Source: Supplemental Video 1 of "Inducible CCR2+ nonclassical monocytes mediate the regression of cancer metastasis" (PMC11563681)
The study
The authors compare subsets of mouse monocytes, including one induced by drugs that activate the receptor NOD2, and test in mice what these cells do in metastasis.

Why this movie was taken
To follow transferred monocytes in the lung of a living, anaesthetised Nod2-/- mouse by intravital two-photon microscopy. The mouse had received B16F10-GFP melanoma cells (green) three days earlier. LY6C-low monocytes were sorted from spleens of MDP-treated (NOD2 agonist) Nr4a1-/- mice, stained with Hoechst 33342 (blue) and injected retro-orbitally (about 240,000 cells). Dextran-rhodamine (red) labels blood vessels. Single panel with a grid; scale bar 30 µm. The printed clock runs from 0:00:00 to 0:29:36 (h:min:s); the legend places imaging within 1 h of monocyte injection, but whether clock zero is the injection is not stated. The display differs between first frame (plain fluorescence) and last (outlined, surface-like), so changes in look may be processing. Some frames are repeats.

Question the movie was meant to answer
Where are the blue-labelled monocytes relative to the green melanoma cells and red vessels, and does this change over time?

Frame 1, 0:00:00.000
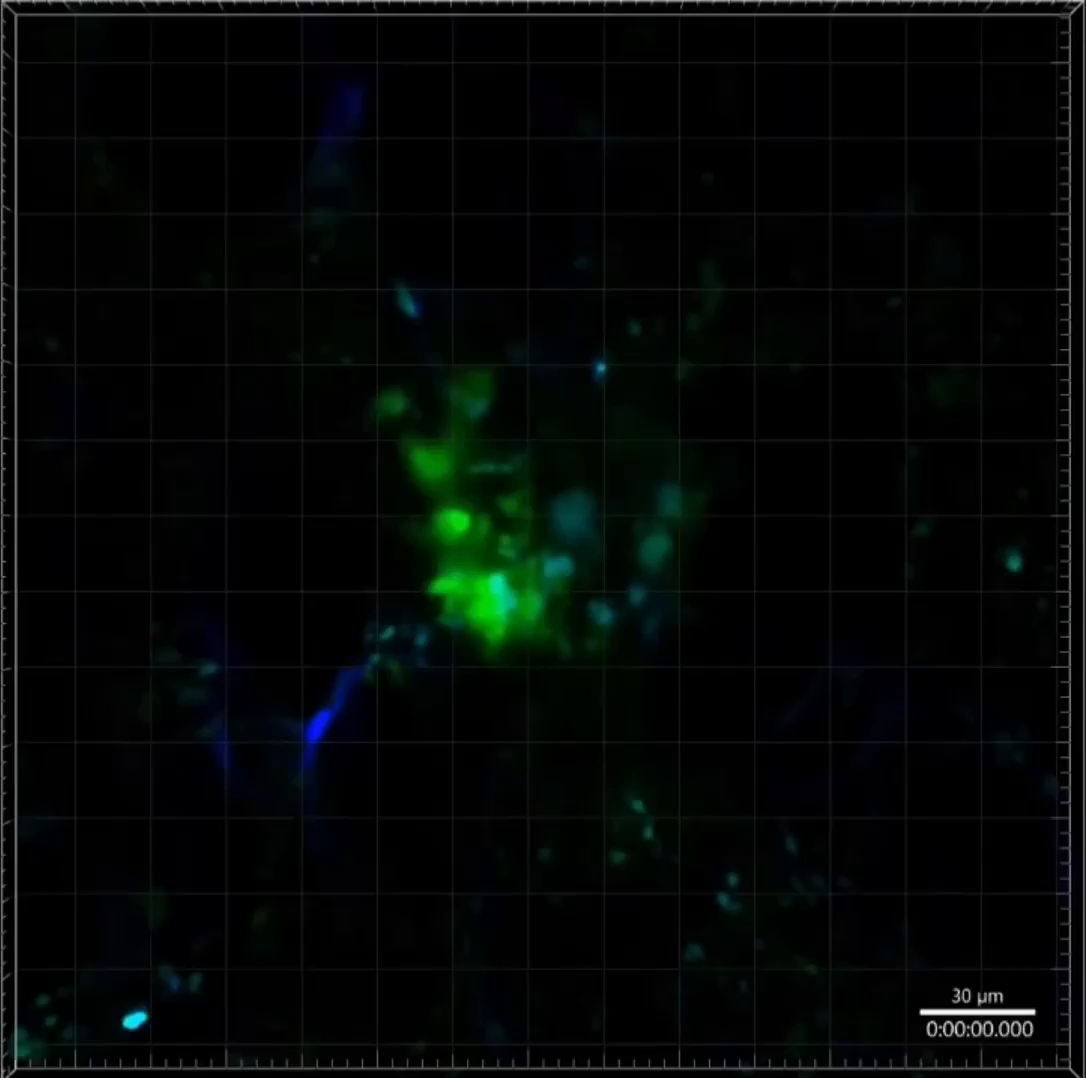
The lung microvasculature is where blood-borne melanoma cells lodge, usually in capillaries barely wider than a cell, and where nonclassical monocytes normally patrol the endothelium and can recruit NK cells or engulf tumour material. Here, a Nod2-/- host carrying three-day-old B16F10-GFP melanoma has received LY6C-low monocytes induced by MDP in donors lacking Nr4a1, the transcription factor that conventional nonclassical monocytes need. Because the host lacks NOD2, it cannot respond to MDP itself, so the test is whether the transferred cells find tumour in the lung.

The melanoma has already formed a small, irregular colony: GFP-bright cells, some rounded and some merged, span roughly 75 µm, consistent with several cells that survived arrest or divided. Compact bodies about 6–13 µm across, with both Hoechst-channel and GFP-channel signal, lie along one flank, and one overlaps the brightest tumour cells. These are candidate monocytes, but Hoechst spillover, lung autofluorescence (for example alveolar macrophages) or overlap in depth could give the same mixture. The long Hoechst-channel strands are probably matrix fibres giving second-harmonic signal, since they are too long and thin for nuclei. Dextran is not evident, so I cannot say whether any candidate is inside a vessel, and one frame cannot show recruitment.

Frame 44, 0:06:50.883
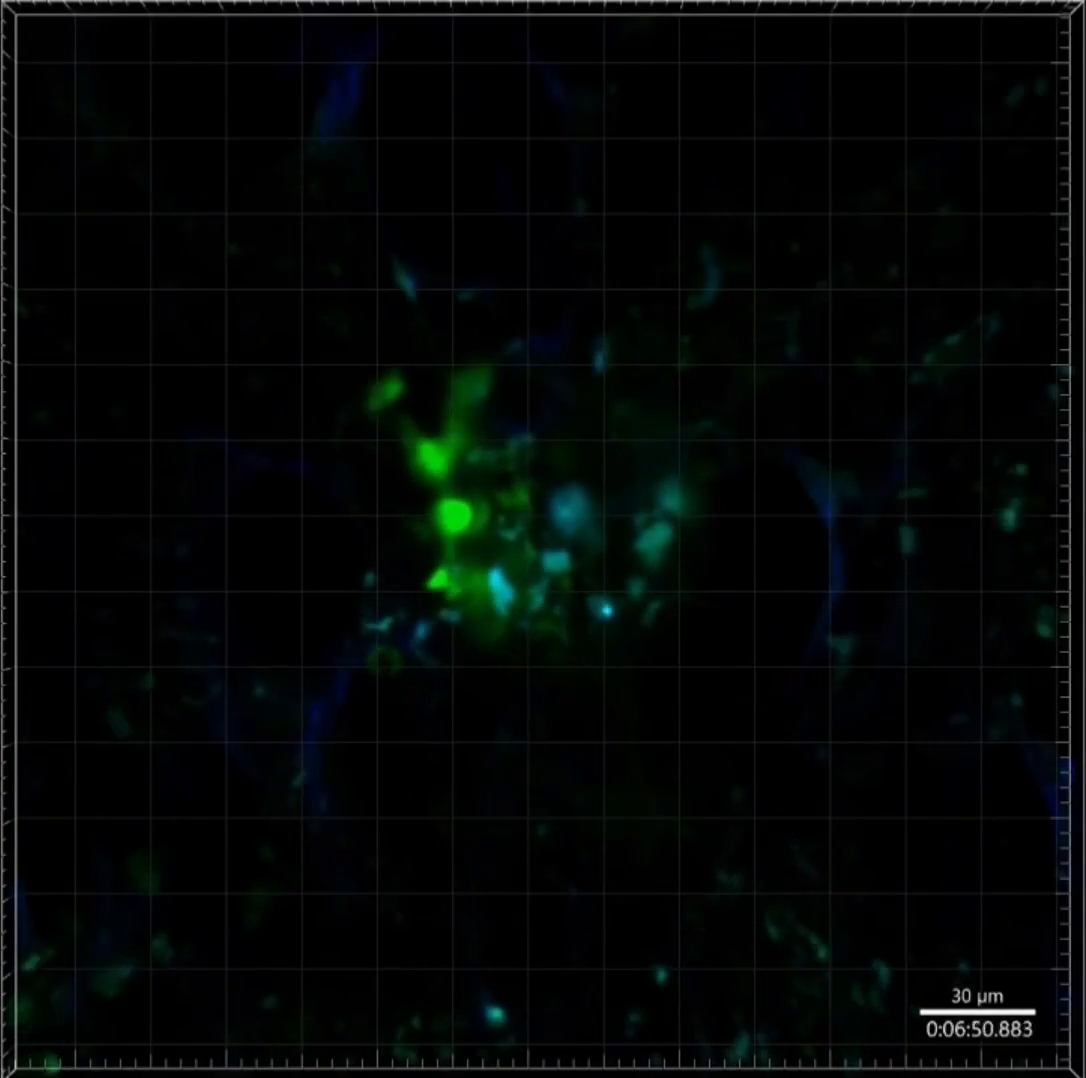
Over nearly seven minutes, the tumour colony and the candidate monocytes beside it hold their places, and no clear new arrival is seen. The large dim body, about 12 µm across, and the flank bodies nevertheless gain roughly half again as much Hoechst-channel signal in place, while the lung around them does not brighten. That could be labelled cells coming into better focus or signal building up in settled cells. Lung patrolling monocytes crawl at about 10 µm/min in health but slow to about 1.5 µm/min near tumour cells by 24 h (PMC8485030), so near-stillness does not exclude monocytes; an autofluorescent macrophage would also stay put. Pinpoints flare and vanish in or beside these bodies, too briefly to follow as cells.

The most changeable Hoechst-bright body lies about 140 µm from the colony. It becomes a cluster about 15 µm wide by 0:36, keeps changing shape within the same small patch and is nearly gone by 6:50, without heading for the tumour. One or a few labelled cells probing in place, or successive passing cells, would fit. It is almost as bright in the GFP channel, so double signal here need not mean tumour material.

The lower melanoma mass loses about 40% of its GFP while a rounded cell above it brightens. Tumour killing could dim GFP, but a nearby fibre fades and others appear mainly between two and a half and four minutes, so a shift in depth is likelier. Dextran is still not evident.

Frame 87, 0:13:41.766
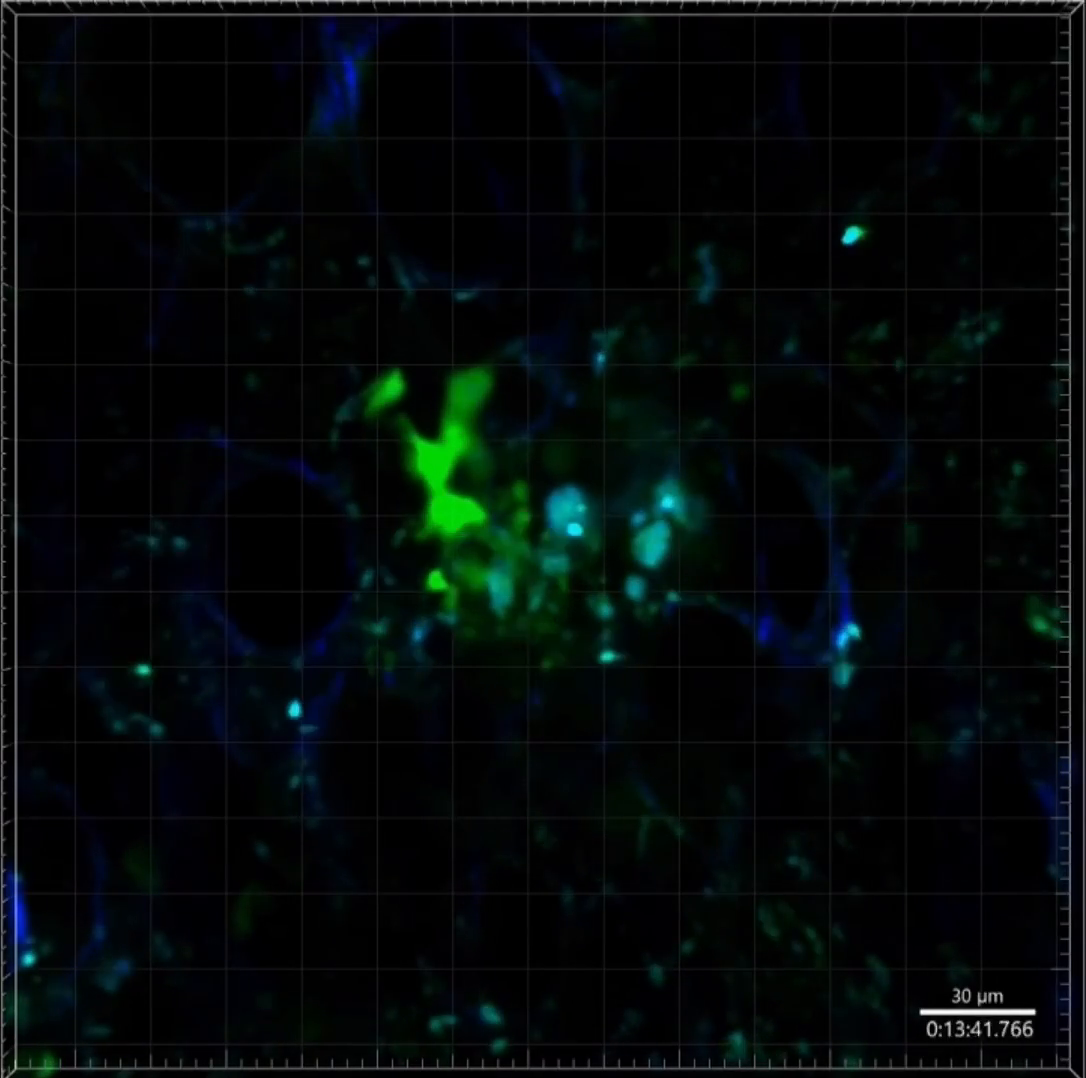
The candidate monocytes beside the melanoma stay in place for another seven minutes while growing brighter, and none visibly crawls in from the surrounding lung. By 13:17 Hoechst-channel signal is about 1.4 times higher in the large body and twice as high in the flank bodies as at 6:51. Their GFP-channel signal rises too, and the surrounding lung also brightens. The elongated body among the tumour cells dims slightly, so the change is not a uniform display gain. A depth shift toward these bodies, or more labelled material in cells already there, remains possible.

At 13:29, spots 2–4 µm across on the large body and in the flank cluster, a compact body about 5 µm across far from the colony, and a new stretch of septal fibre all appear in one 12-second step. This shared timing points to a change of depth rather than a cell delivered by blood. Another body, in an alveolar wall, brightens in place from about nine minutes and stays, more like a lodged or resident cell.

The tumour's upper cells brighten and appear to join. Septal fibres now outline round airspaces about 40 µm wide, supporting matrix signal and a continuing depth shift rather than tumour growth.

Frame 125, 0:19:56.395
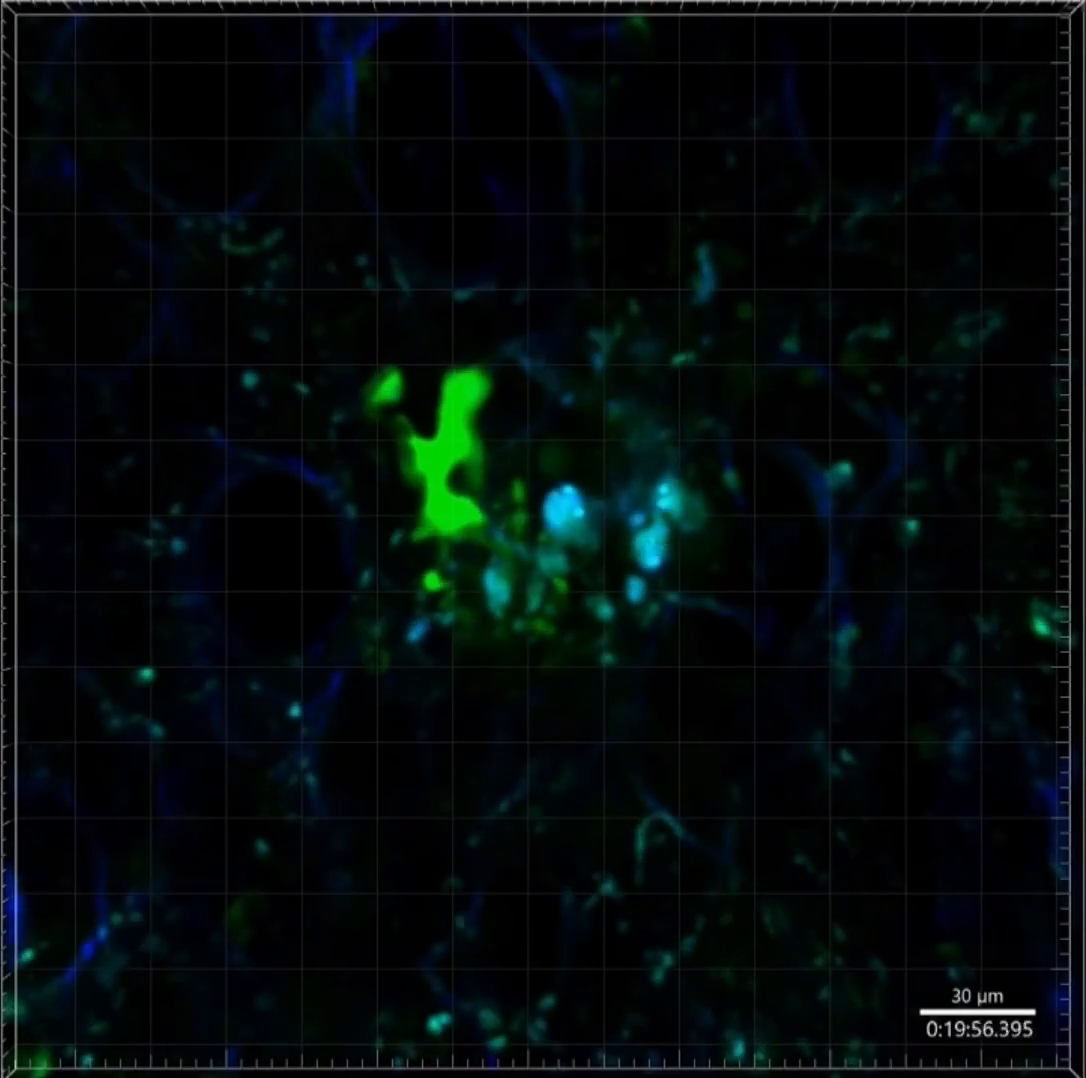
The candidate monocytes beside the tumour persist and keep brightening in place, while most Hoechst-bright bodies elsewhere are brief. From 13:53 to 19:56 the Hoechst-channel signal in the large body and in the flank rises by a further 60% or so. The large body wavers between time points, with pinpoints inside it, but its net change is upward; a labelled cell or debris-laden macrophage coming into focus would fit. The compact body far from the colony and the septal stretch that appeared with it are both gone within 12 seconds, which favours a passing depth change. Other bodies come and go around sixteen minutes without a track, and dextran is still not evident, so I see no recruitment.

A round GFP-bright body about 4–5 µm across appears at 15:54 within the dark airspace beyond the flank. From 16:43 one like it lies against the septal wall nearer the tumour, about 11 µm away, and brightens at 17:07. By 17:31 a fainter body with both Hoechst-channel and GFP-channel signal marks nearly the same wall and remains. If this is one particle it moved, perhaps a tumour fragment or debris loose in the airspace; two particles at different depths would look the same.

The melanoma's upper cells form one GFP-bright mass about 43 µm long, with no sign of killing there, though its filling-in could be cells spreading or the continuing depth shift.

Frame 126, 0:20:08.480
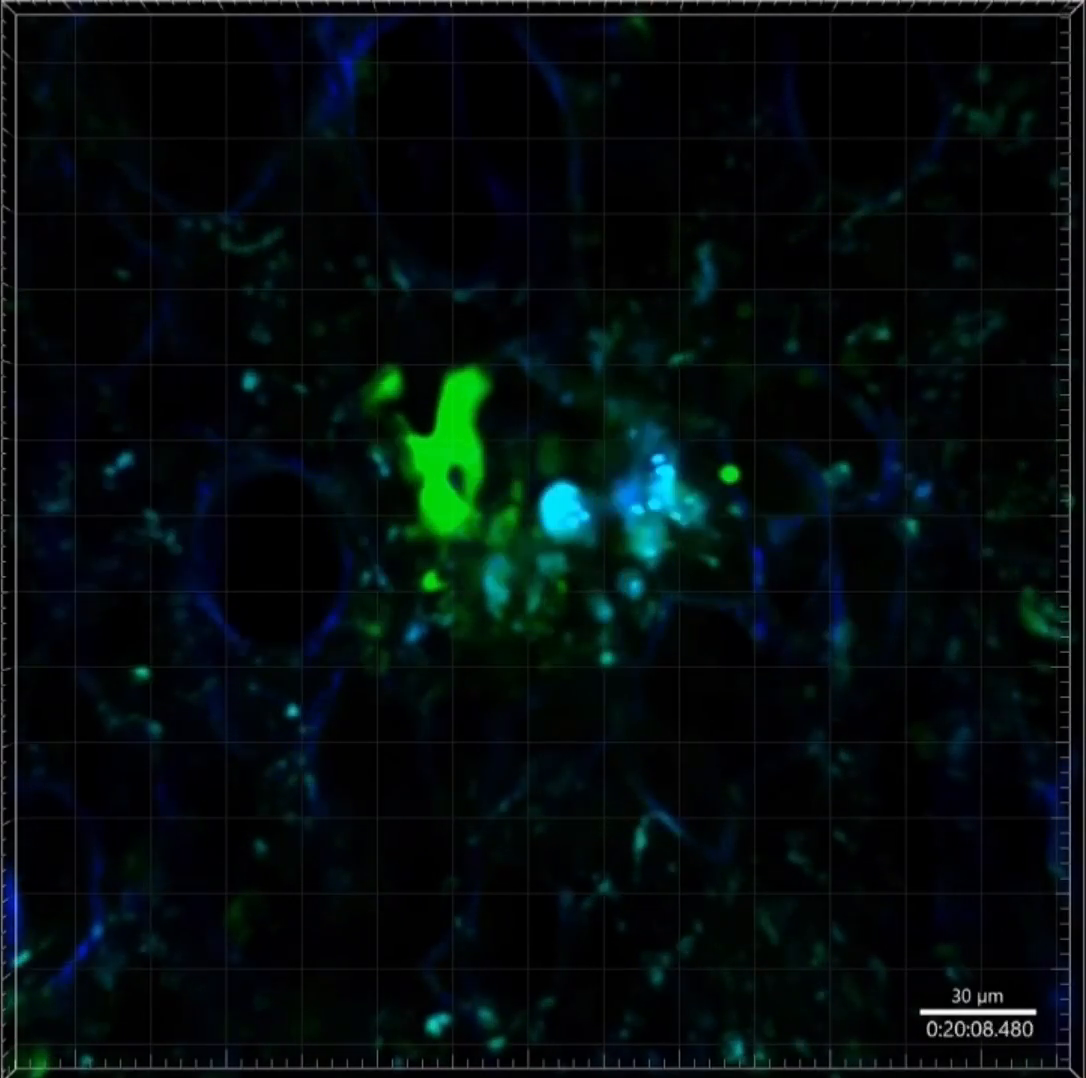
The tissue at the imaged depth probably shifted over these 12 seconds, because the tumour, the candidate monocytes and the alveolar walls all change together. One septal ring becomes more complete and fibres beyond the flank cluster appear, while the notch in the melanoma mass becomes a small gap enclosed by GFP. Closing about 5 µm that fast would be unusual for melanoma protrusion.

In the flank cluster, the lower body dims as pinpoints and a diffuse Hoechst-channel patch brighten roughly 15 µm away. Crawling would need some 70 µm/min, far above patrolling speed, so different cells or parts of cells have probably come into view. The large body brightens and widens from about 11 to 14 µm without moving, leaving its identity open.

A compact GFP-bright body about 5 µm across appears on the septal wall beyond the cluster, where a fainter double-signal body already lay and close to where a similar GFP body was seen at 17:07. It may therefore be a fragment or cell tip held at another depth rather than something newly delivered by blood. It is small for a whole B16F10 cell, and nothing shows monocytes releasing or engulfing it.

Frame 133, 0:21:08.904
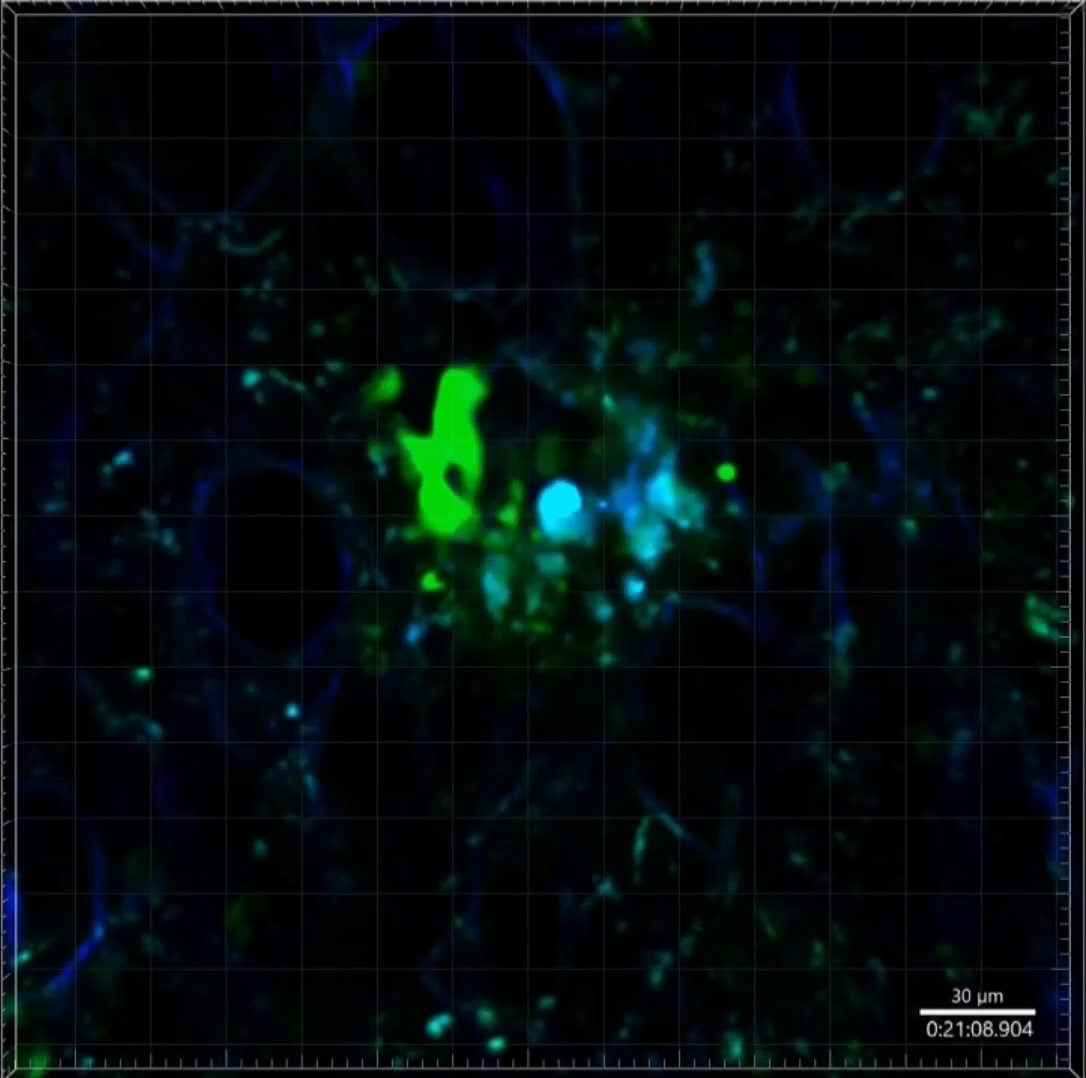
The cells around the melanoma mostly hold position for this minute, so there is still no sign of monocytes closing in. The large body stays roughly 15 µm from the main tumour mass. It loses its pinpoints and looks smoother, and the pinpoints in the flank cluster vanish within about 24 seconds while the diffuse Hoechst-channel patch around them remains. That is too brief for stable whole nuclei, and fits moving granules or debris, or small depth changes. Just below the cluster, a ring-like body becomes compact and bright without moving, probably as its centre comes into focus; septal fibres nearby also change.

The small round GFP-bright body beyond the cluster stays within about 1 µm of its place, so it is lodged or held in tissue rather than flowing freely in blood. No monocyte visibly contacts it.

The melanoma mass keeps its GFP and its enclosed gap, again giving no sign of killing. A GFP-bright spot about 5 µm across sharpens between it and the large body, too small to identify as a separate tumour cell.

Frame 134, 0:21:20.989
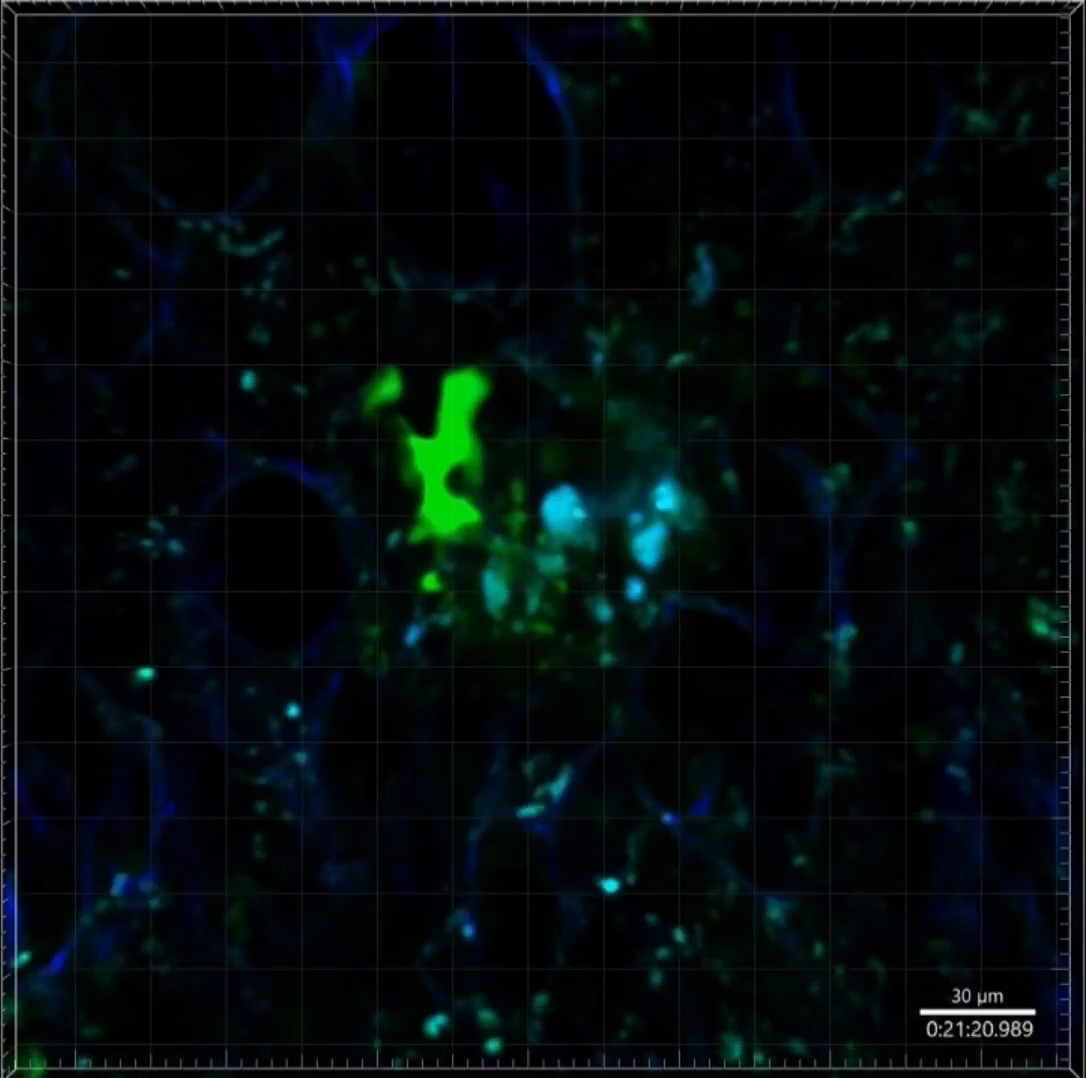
The tissue at the imaged depth has probably shifted back near the tumour within these 12 seconds, largely undoing the change seen near 20:08. The melanoma's enclosed gap reopens into a notch, the diffuse Hoechst-channel patch in the flank cluster fades, and the cluster's lower body, about 12 µm long, brightens in place. Cells crawling or dying would hardly reverse so many changes together, whereas breathing or drift in a living lung could.

The small GFP-bright body beyond the cluster gives way to the fainter double-signal body that marked the same wall before. Because its bright form came and went with these shifts, it is more likely a tumour fragment or cell tip held at another depth than something delivered by blood, although detachment cannot be excluded.

Two elongated double-signal bodies appear side by side about 35–40 µm from the melanoma's lower edge, at a junction of newly visible septal fibres, with a compact one farther away. They could be labelled monocytes lodged in alveolar walls, but arriving together with the fibres they probably came into view rather than migrated. The large body dims and regains a pinpoint without moving. I still see no monocyte approach or tumour killing.

